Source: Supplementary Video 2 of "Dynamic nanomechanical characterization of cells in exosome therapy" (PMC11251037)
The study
The authors use three-dimensional traction force microscopy to ask how exosomes from human umbilical cord mesenchymal stem cells affect human endometrial stromal cells injured in culture with mifepristone (48 h). Cells sit on a collagen-coated polyacrylamide gel (about 5.8 kPa) with a single layer of fluorescent beads; bead displacements are used to calculate the stress the cell exerts on the gel.

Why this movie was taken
To follow one injured cell live after exosomes were added at t = 0 min. Left: calculated stress map with a printed clock in minutes; arrows are in-plane stress (reference arrow 1200 Pa), and the colour scale (-120 to 120) is probably out-of-plane stress in Pa, though the video caption does not say so. Right: grey transmitted-light view of the same field, probably differential interference contrast, showing cell position and shape. Images were taken every 5 min; the clock runs from 5 to 300 min. Scale bar 20 µm.

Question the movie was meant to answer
Do the cell's traction on the gel and its shape change over time after exosome addition, and if so, when and where?

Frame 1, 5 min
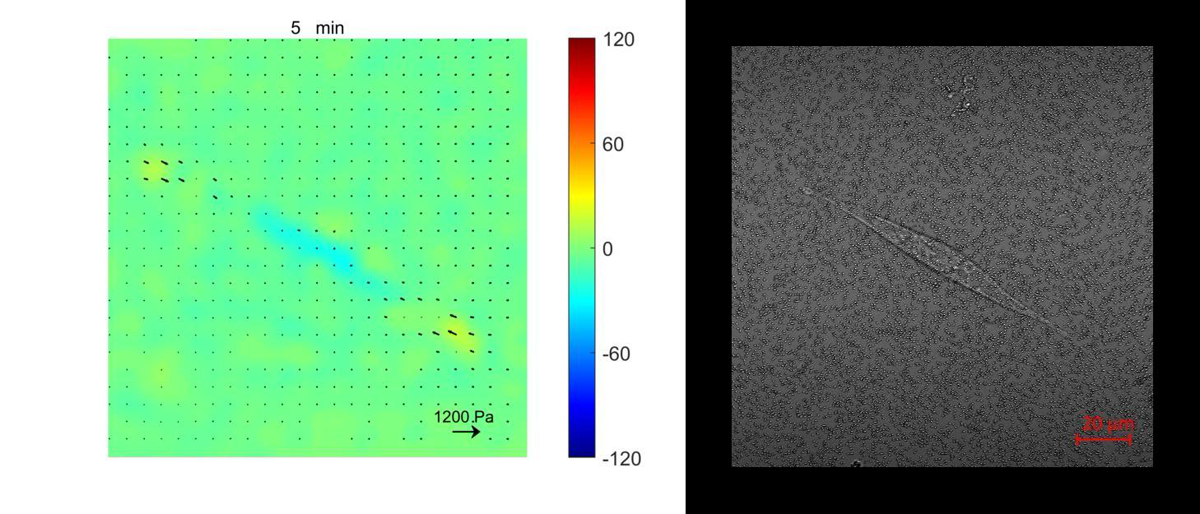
This endometrial stromal cell, a fibroblast-like cell of the uterine lining, holds itself stretched by pulling on the gel at its two ends. In cells of this type, myosin II contracts actin stress fibres, and integrin-based focal adhesions pass that force to the collagen; the soft gel yields, so its bead displacements report the pull. Mifepristone, a progesterone-receptor antagonist, has injured the cell for 48 h. The experiment asks whether stem-cell exosomes, which can signal at the surface or deliver proteins and RNA after uptake, change its contractility and shape, and how quickly.

Five minutes after exosome addition, the cell is a thin spindle roughly 100 µm long, with a granular central body tapering into two narrow processes. It is still attached and polarised, but its traction is weak: the few visible arrows lie along the cell axis at the two tips, well below the 1200 Pa reference. The out-of-plane map is mildly positive at the tips and negative beneath the body. If positive means upward, the tips lift the gel while the body, probably including the nucleus, presses into it, as expected when tensed fibres arch over the cell centre. With no pre-exosome frame, this serves only as an early reference, probably still close to the injured state.

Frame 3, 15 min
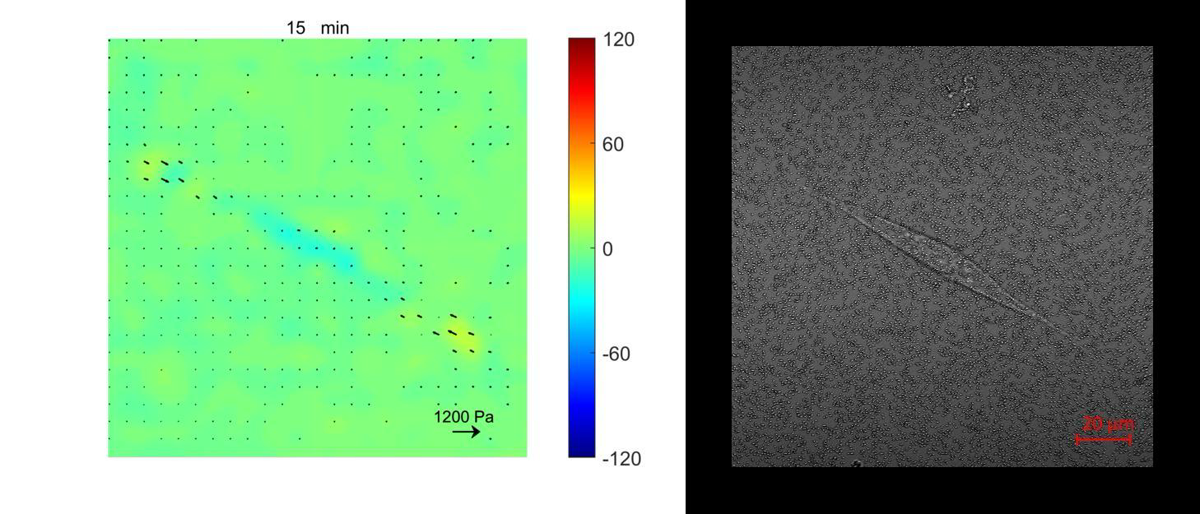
The cell keeps a steady, weak pull between the same two end anchorages, with no clear response to exosomes in the first 15 min. In-plane stress stays at the two tips and along the cell axis, still well below the reference, and the spindle keeps its length and width. The downward pressing under the body also persists; its small rise and fall matches shifts in cell-free gel, so these are baseline drift rather than changes in contraction.

One local difference may be real: at the upper-left tip, a small negative patch appears just inside the positive one by 10 min and is still there at 15 min. A lift beside a press would fit an adhesion site tilting under the pull of its stress fibre, though the signal is near the noise.

The stability is unsurprising: exosome uptake and any cargo-driven change in protein production usually take longer, although rapid surface signalling could have acted by now.

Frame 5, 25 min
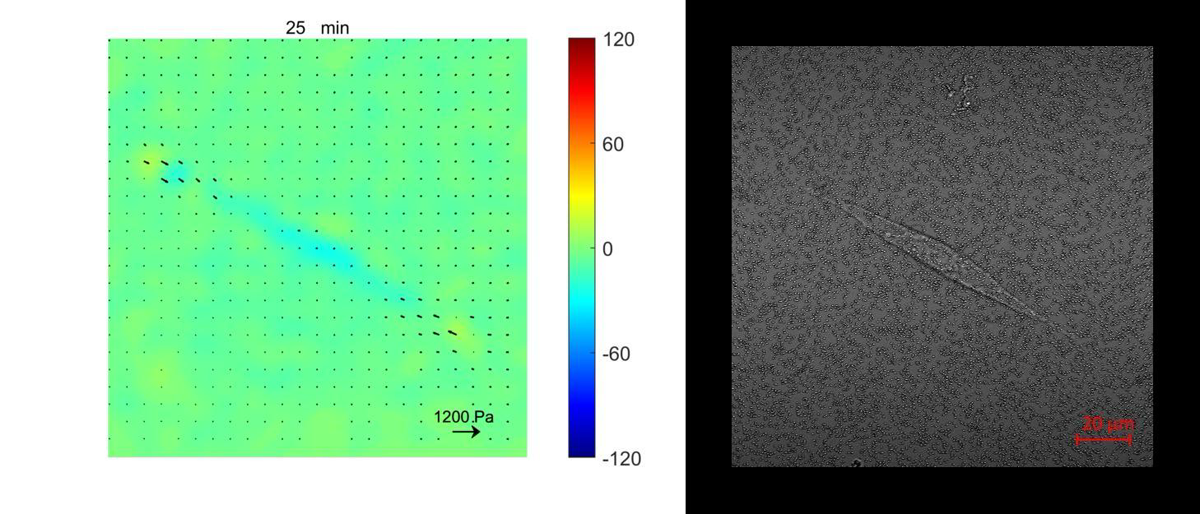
The cell keeps its length, spindle shape and two end anchorages, but its load on the gel may be starting to spread inward from the tips. The press under the body now continues as a narrow band into both processes. Cell-free gel drifted negative at 20 min and has only partly recovered, so some of the apparent deepening is baseline, but the band's lengthening follows the cell axis and probably belongs to the cell.

At the lower-right end, the lift at the tip is fainter than at 15 min, but it already dipped at 10 min and came back at 15 min, as the cell-free gel also fell and rose. The longest in-plane stress still sits at this lift, as it did at 5 and 15 min, so the outermost adhesions probably still carry the main stress-fibre pull there. The upper-left lift-and-press pair persists through 25 min, making a real adhesion site more likely. Total pull is not clearly stronger, so an exosome effect remains unproven.

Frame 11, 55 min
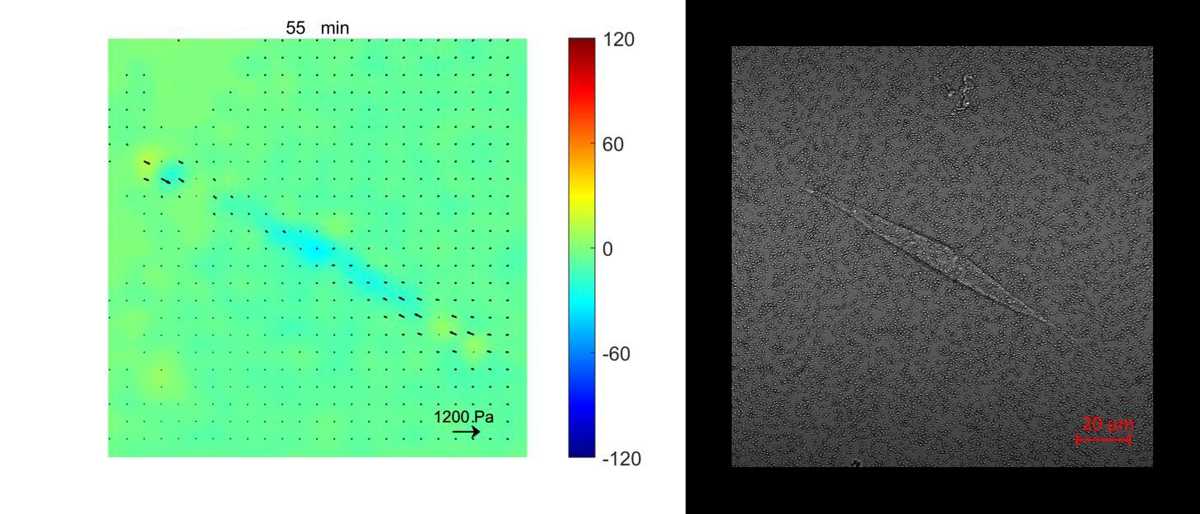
The cell seems to be rebuilding its lower-right anchorage rather than pulling harder overall. Its single lift near that tip broadens by 40 min, and from 45 min it separates into two spots about 13 µm apart, one farther out than before and one nearer the body. This pattern holds through 55 min while the background drifts, so it is probably real. The cell may have made a new adhesion farther along a thin process and kept or shifted an older one behind it, sharing the stress-fibre load. The small in-plane stresses there are likewise spread along the process rather than concentrated at one point.

The press beneath the body also becomes uneven from 45 min, with its strongest part toward the upper-left and a weaker lobe running into the lower-right process. The upper-left lift-and-press pair stays put, and the cell remains a spindle. The weakened lower-right lift I noted at 25 min recovered by 35 min, so it was not a lasting unloading. Without an untreated comparison, this could be ordinary adhesion turnover rather than an exosome effect.

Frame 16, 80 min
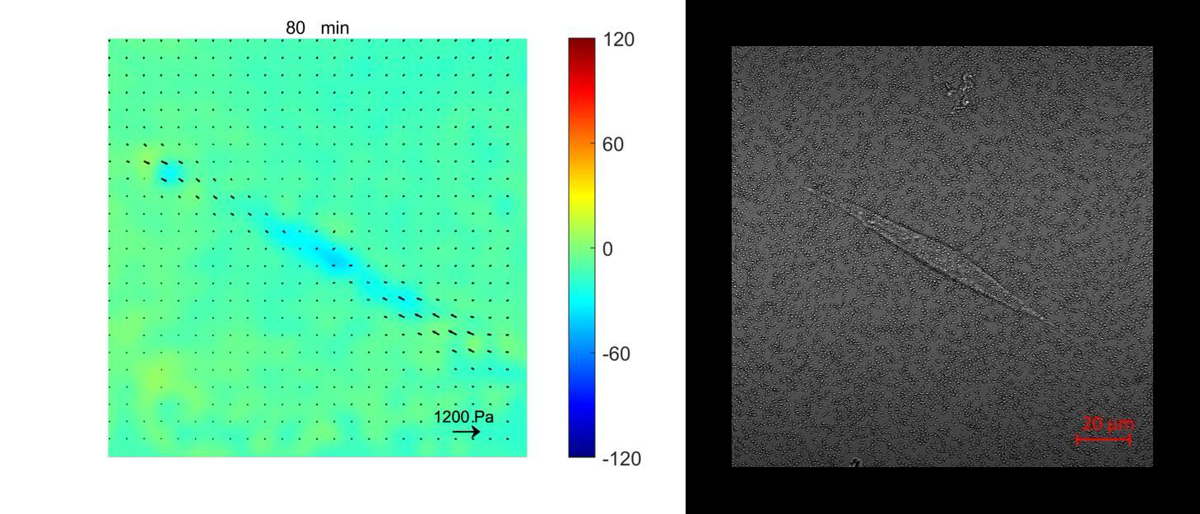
The cell seems to be spreading its pull along both processes while holding its length, so any added tension is nearly isometric. Toward the upper-left tip, small in-plane stresses that sat mainly at the lift-and-press pair extend along the process, and by 75–80 min they form an almost continuous track to the body. More appear around the lower-right end too. Adhesions behind the tips are probably engaging, or stress fibres are tightening modestly; individual stresses remain well below the reference.

The press under the body is deepest at 80 min, with its peak nearer the cell centre. Much of the cell-free gel turns negative in that same frame, so only the local peak hints at stronger pressing, and it needs confirmation.

The two lower-right lifts I read as a rebuilt anchorage are less stable than I suggested: the inner one weakens after 60 min, while the outer persists to 75 min before fading into the drift. Gradual exosome-driven strengthening is possible, but unproven.

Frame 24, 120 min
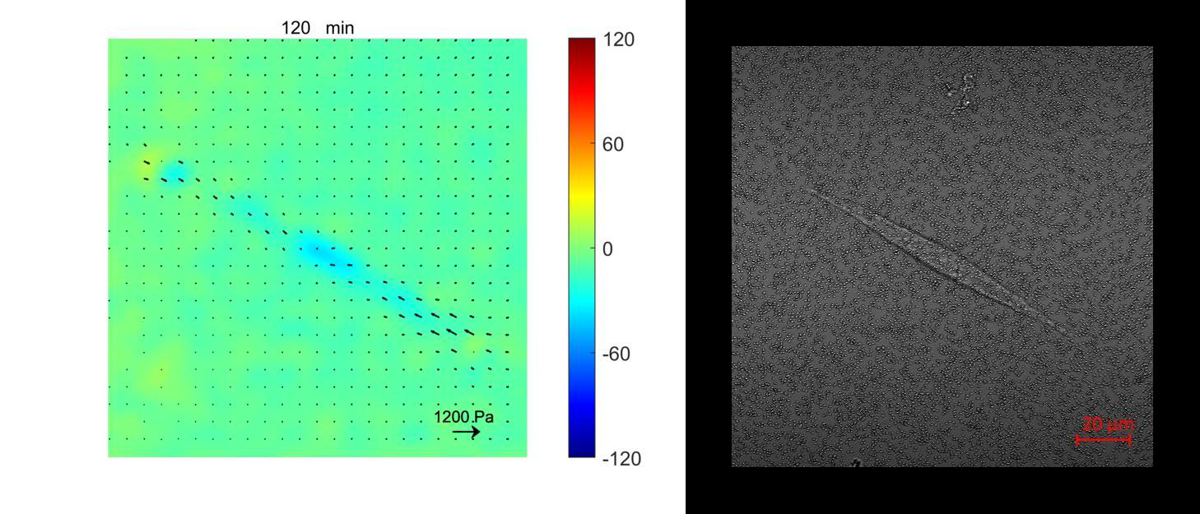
The cell keeps its lower-right anchorage far out and may be starting to pull harder on it at 120 min. The process leading there looks clearer from about 95 min, but it reaches no farther than in the first frames, roughly 105 µm from the opposite tip, so focus rather than extension probably explains the change. The outer lift is distinct again from 95 to 115 min, so its fading at 80 min was probably drift rather than adhesion loss.

Through 115 min the in-plane stresses vary with the drift, and the deeper press at 80 min is not sustained as the cell-free gel returns toward zero. At 120 min the gel turns negative again and the press deepens. The in-plane stresses along the lower-right process also lengthen, and together exceed those at 80–85 min by about a quarter even though the drift was larger then. Stress fibres in this process may be tightening, through more myosin activity or more engaged adhesions. The upper-left end gains much less, although end forces should balance, so one frame is only a first hint of stronger pull and says nothing yet about exosomes.

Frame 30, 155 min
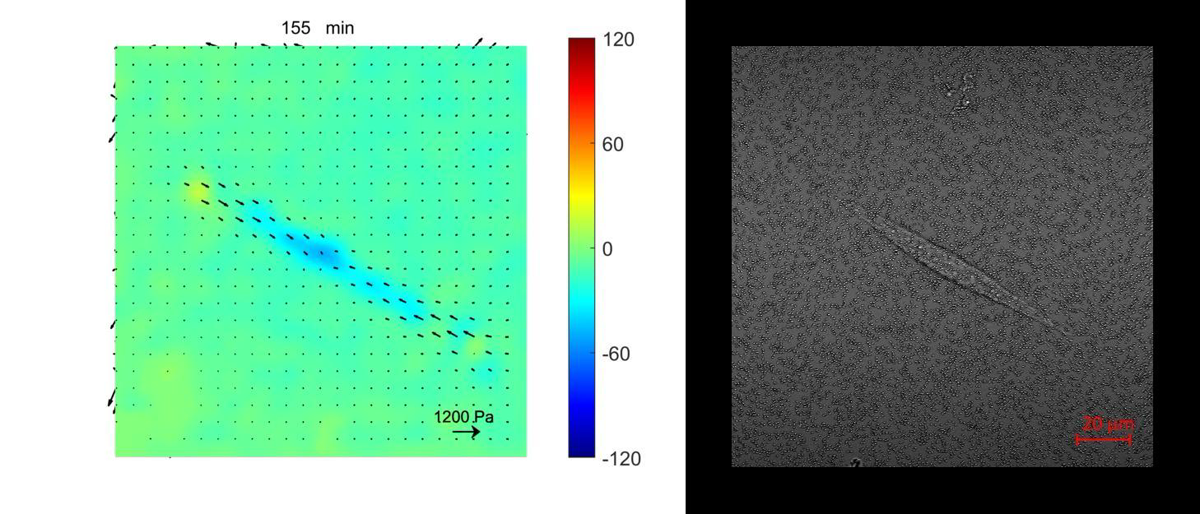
The cell lets go of its upper-left anchorage and re-anchors closer to the body, the first large shape change in the movie, while pulling harder from both ends. The lift-and-press pair that had marked this adhesion site since about 10 min weakens from 125–130 min and is nearly gone by 135–140 min. The visible tip draws back from about 130 min and in-plane stress gathers along the inner process. By 145 min a new lift sits roughly 18 µm nearer the body, and it holds at 155 min with stresses pointing inward.

The stronger lower-right pull hinted at 120 min persists, and the upper-left process joins from 135 min. By 145 min the summed in-plane stresses at both ends are nearly twice those at 110 min, when the cell-free gel was at a similar level, and the press beneath the body is deeper too, so drift does not explain the rise. The map is redrawn with new borders at 155 min, but the rise came before that.

The outer adhesions probably slid or gave way under this growing tension until adhesions farther in took the load. In other cells, a local burst of myosin-driven traction can precede adhesion sliding and disassembly (PMC11217342). The lower-right anchorage stays put, so the cell shortens from one end. Exosomes may have promoted the tension or the release, but spontaneous retraction is equally possible.

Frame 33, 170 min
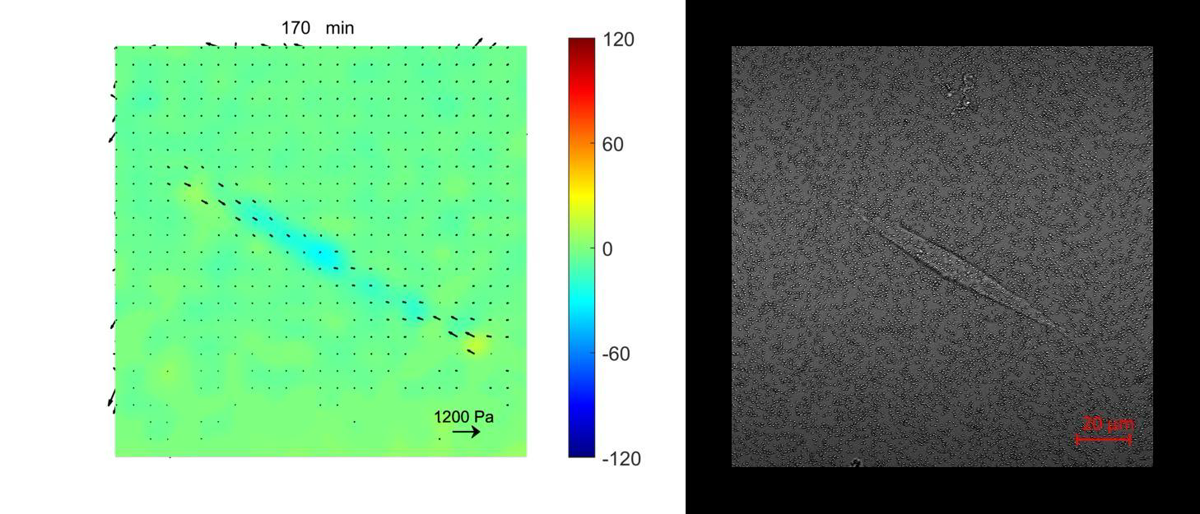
The cell eases its pull markedly after re-anchoring, and the new upper-left adhesion site is not yet secure. Its lift is clear at 160 min, then fades by 170 min even as the cell-free gel drifts toward positive values, so drift alone should not hide it. In-plane stresses shorten along both processes: at 170 min their sum at each end is about a third below that at 145 min, when the gel was at the same level. It still exceeds the sum at 110 min, so the cell has not returned fully to its earlier state.

The press beneath the body becomes shallower, partly because of that drift, but it weakens more in the lobe toward the lower right than under the upper-left part of the body. The lower-right lift stays in place, and much of its apparent gain follows the gel. The spindle shows no further large retraction.

Young adhesions probably slip or turn over under load, letting attached stress fibres relax; a drop in myosin activity would look similar. The matching fall at both ends is what force balance requires if one end gives. Neither explanation points specifically to exosomes.

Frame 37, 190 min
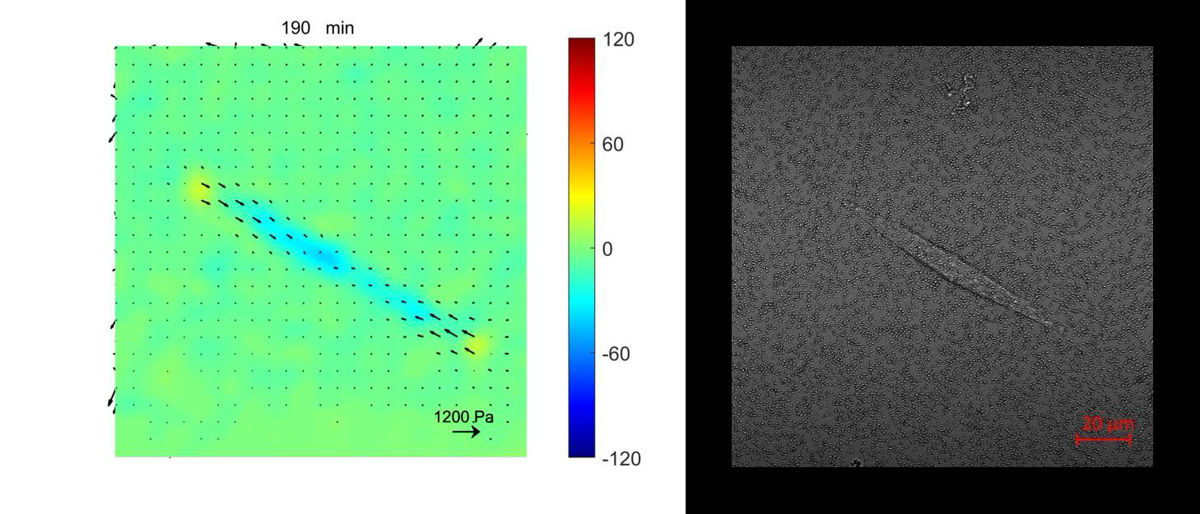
The cell recovers its pull from both ends. In-plane stresses lengthen along both processes from 175 min and hold through 190 min, the longest, at the lower-right end, reaching roughly half the 1200 Pa reference. Summed at each end they are about 60% above 170 min and back at the level of 145–155 min. They point inward from opposite ends, as expected of one contractile cell whose end forces must balance. The re-formed upper-left lift returns and grows, while the press beneath the body deepens and becomes continuous into both processes. Cell-free gel barely shifts, so drift is an unlikely cause.

The easing I described at 170 min was therefore brief, and the upper-left anchorage has held. Its adhesions have probably matured under load, letting stress fibres build tension again; higher myosin activity, for instance through RhoA–ROCK signalling, could drive the same change. The spindle shows little shortening, so this pull is nearly isometric.

About three hours would suit vesicle uptake, which in cultured HEK cells is clear by 2–4 h (PMC7445225), but recovery after spontaneous re-anchoring fits equally well.

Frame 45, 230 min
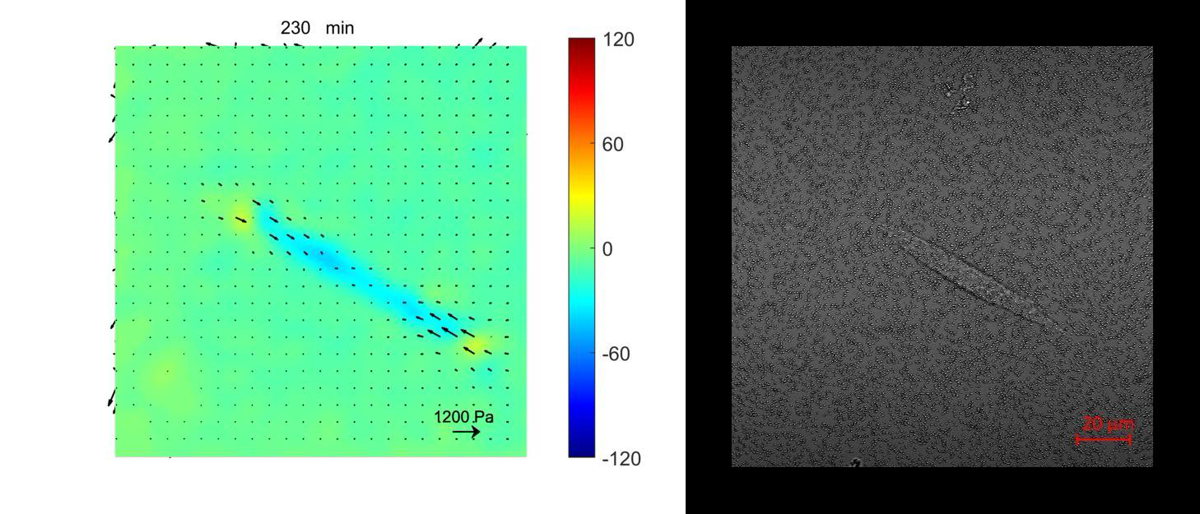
The cell shortens again from its upper-left end while keeping up its pull, so the nearly isometric phase is over. The upper-left lift holds at 195 min, shifts inward by 205 min, stretches into two spots at 215 min and is re-formed by 225–230 min roughly 17 µm nearer the body. The visible tip retreats with it, while the lower-right lift stays fixed. The cell probably hands load from outer adhesions to inner ones as it reels in this process: tension is transferred rather than lost, unlike at 135–140 min, when the lift nearly vanished. The anchorage I called matured at 190 min was therefore only temporary.

The summed pull stays high through 220 min, but the stresses gather near the two lifts, where the longest now exceed half the reference. This would fit fewer adhesions each carrying more stress-fibre load. At 230 min they shorten at the upper left, perhaps as the new site settles. The press becomes more even toward the lower right, though negative drift contributes.

Repeated release at one end resembles rear retraction in a migrating fibroblast, and the widest part of the body now lies roughly 8 µm nearer the held end than at the start. The front, however, has not advanced. An exosome effect remains possible, not shown.

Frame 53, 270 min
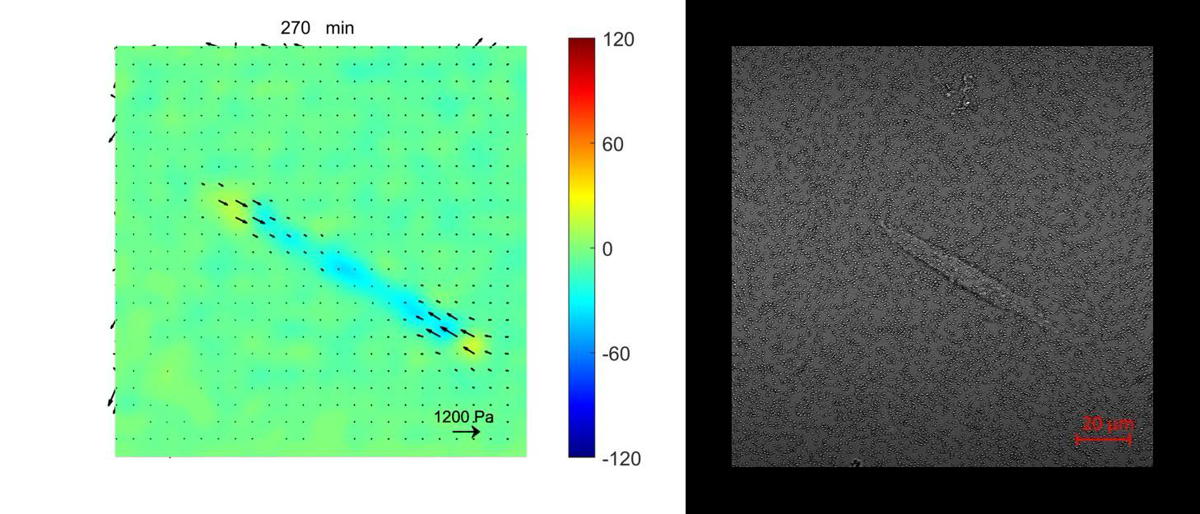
The cell stops retracting and firms up its newest upper-left anchorage, again pulling from both ends at nearly constant length. In-plane stresses at that end lengthen again by 240 min along the process, although the lift itself fades at 240–245 min while the gel is drifting negative. The lift then returns broader from 250 min, centred roughly 5 µm farther out, with inward stresses that stay longer than at 230 min through 270 min. The visible tip also reaches slightly outward, so new adhesions probably formed just beyond the old ones and took up stress-fibre tension. Cell-free gel drifts positive, inflating both lifts, but that would not by itself explain the longer in-plane stresses. The lower-right anchorage stays fixed and strongly loaded, its longest stresses near two thirds of the reference. From about 240 min a second, faint lift comes and goes beside that process; no matching protrusion is visible, so its origin is unclear.

The deepest press under the body moves about 10 µm toward the cell centre after 250 min. The nucleus may have shifted, or tension over the body may have redistributed; the cell outline shows no clear body movement in this interval. The cycle of slip, re-anchoring and reloading thus repeats, and fits ordinary adhesion turnover as well as an exosome effect.

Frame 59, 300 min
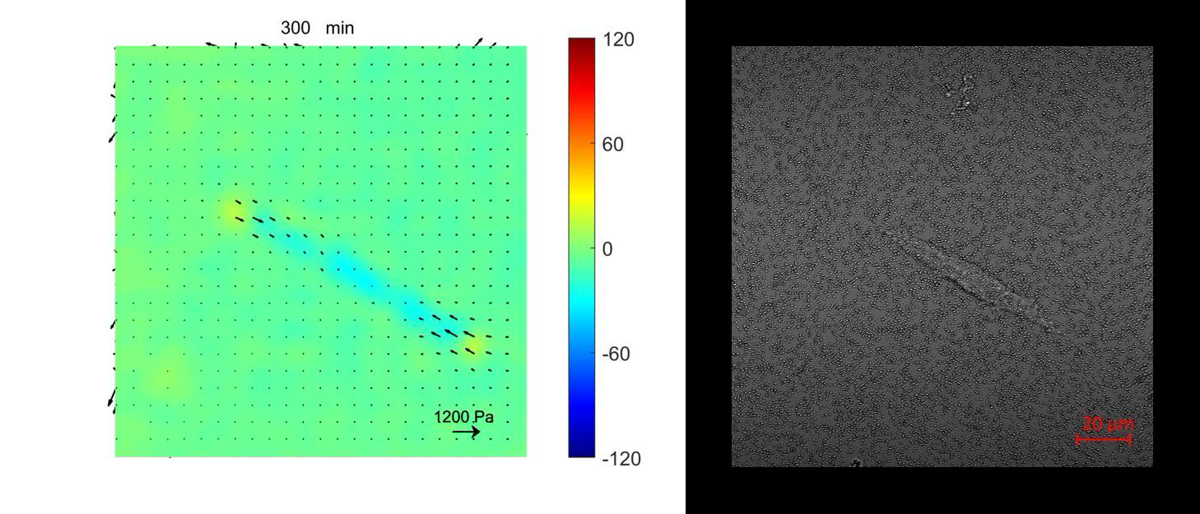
The cell partly slips again at its upper-left anchorage and pulls less as it does so. Through 290 min it keeps the two-ended pull I described at 270 min, with a brief dip at 280 min. At 295 min the upper-left lift becomes compact and moves a few micrometres inward, its outermost in-plane stresses disappear, and by 300 min the stresses have shortened at both ends, as force balance requires. Their sum at each end is then roughly 40% below 290 min. The visible tip may also draw back slightly. The outer adhesions probably let go, leaving the inner ones to carry a slacker set of stress fibres. The press becomes shallower too, though drift toward positive values in cell-free gel contributes.

The lower-right lift stays fixed, and the process there reaches no farther than at the start, so this end has held without advancing.

Over five hours, traction rises between 120 and 155 min, dips at 165–170 min, recovers by 180 min and stays high until this last slip, while the cell shortens stepwise from one end. Both changes follow exosome addition, but one cell without an untreated comparison cannot separate exosome action from normal adhesion turnover.

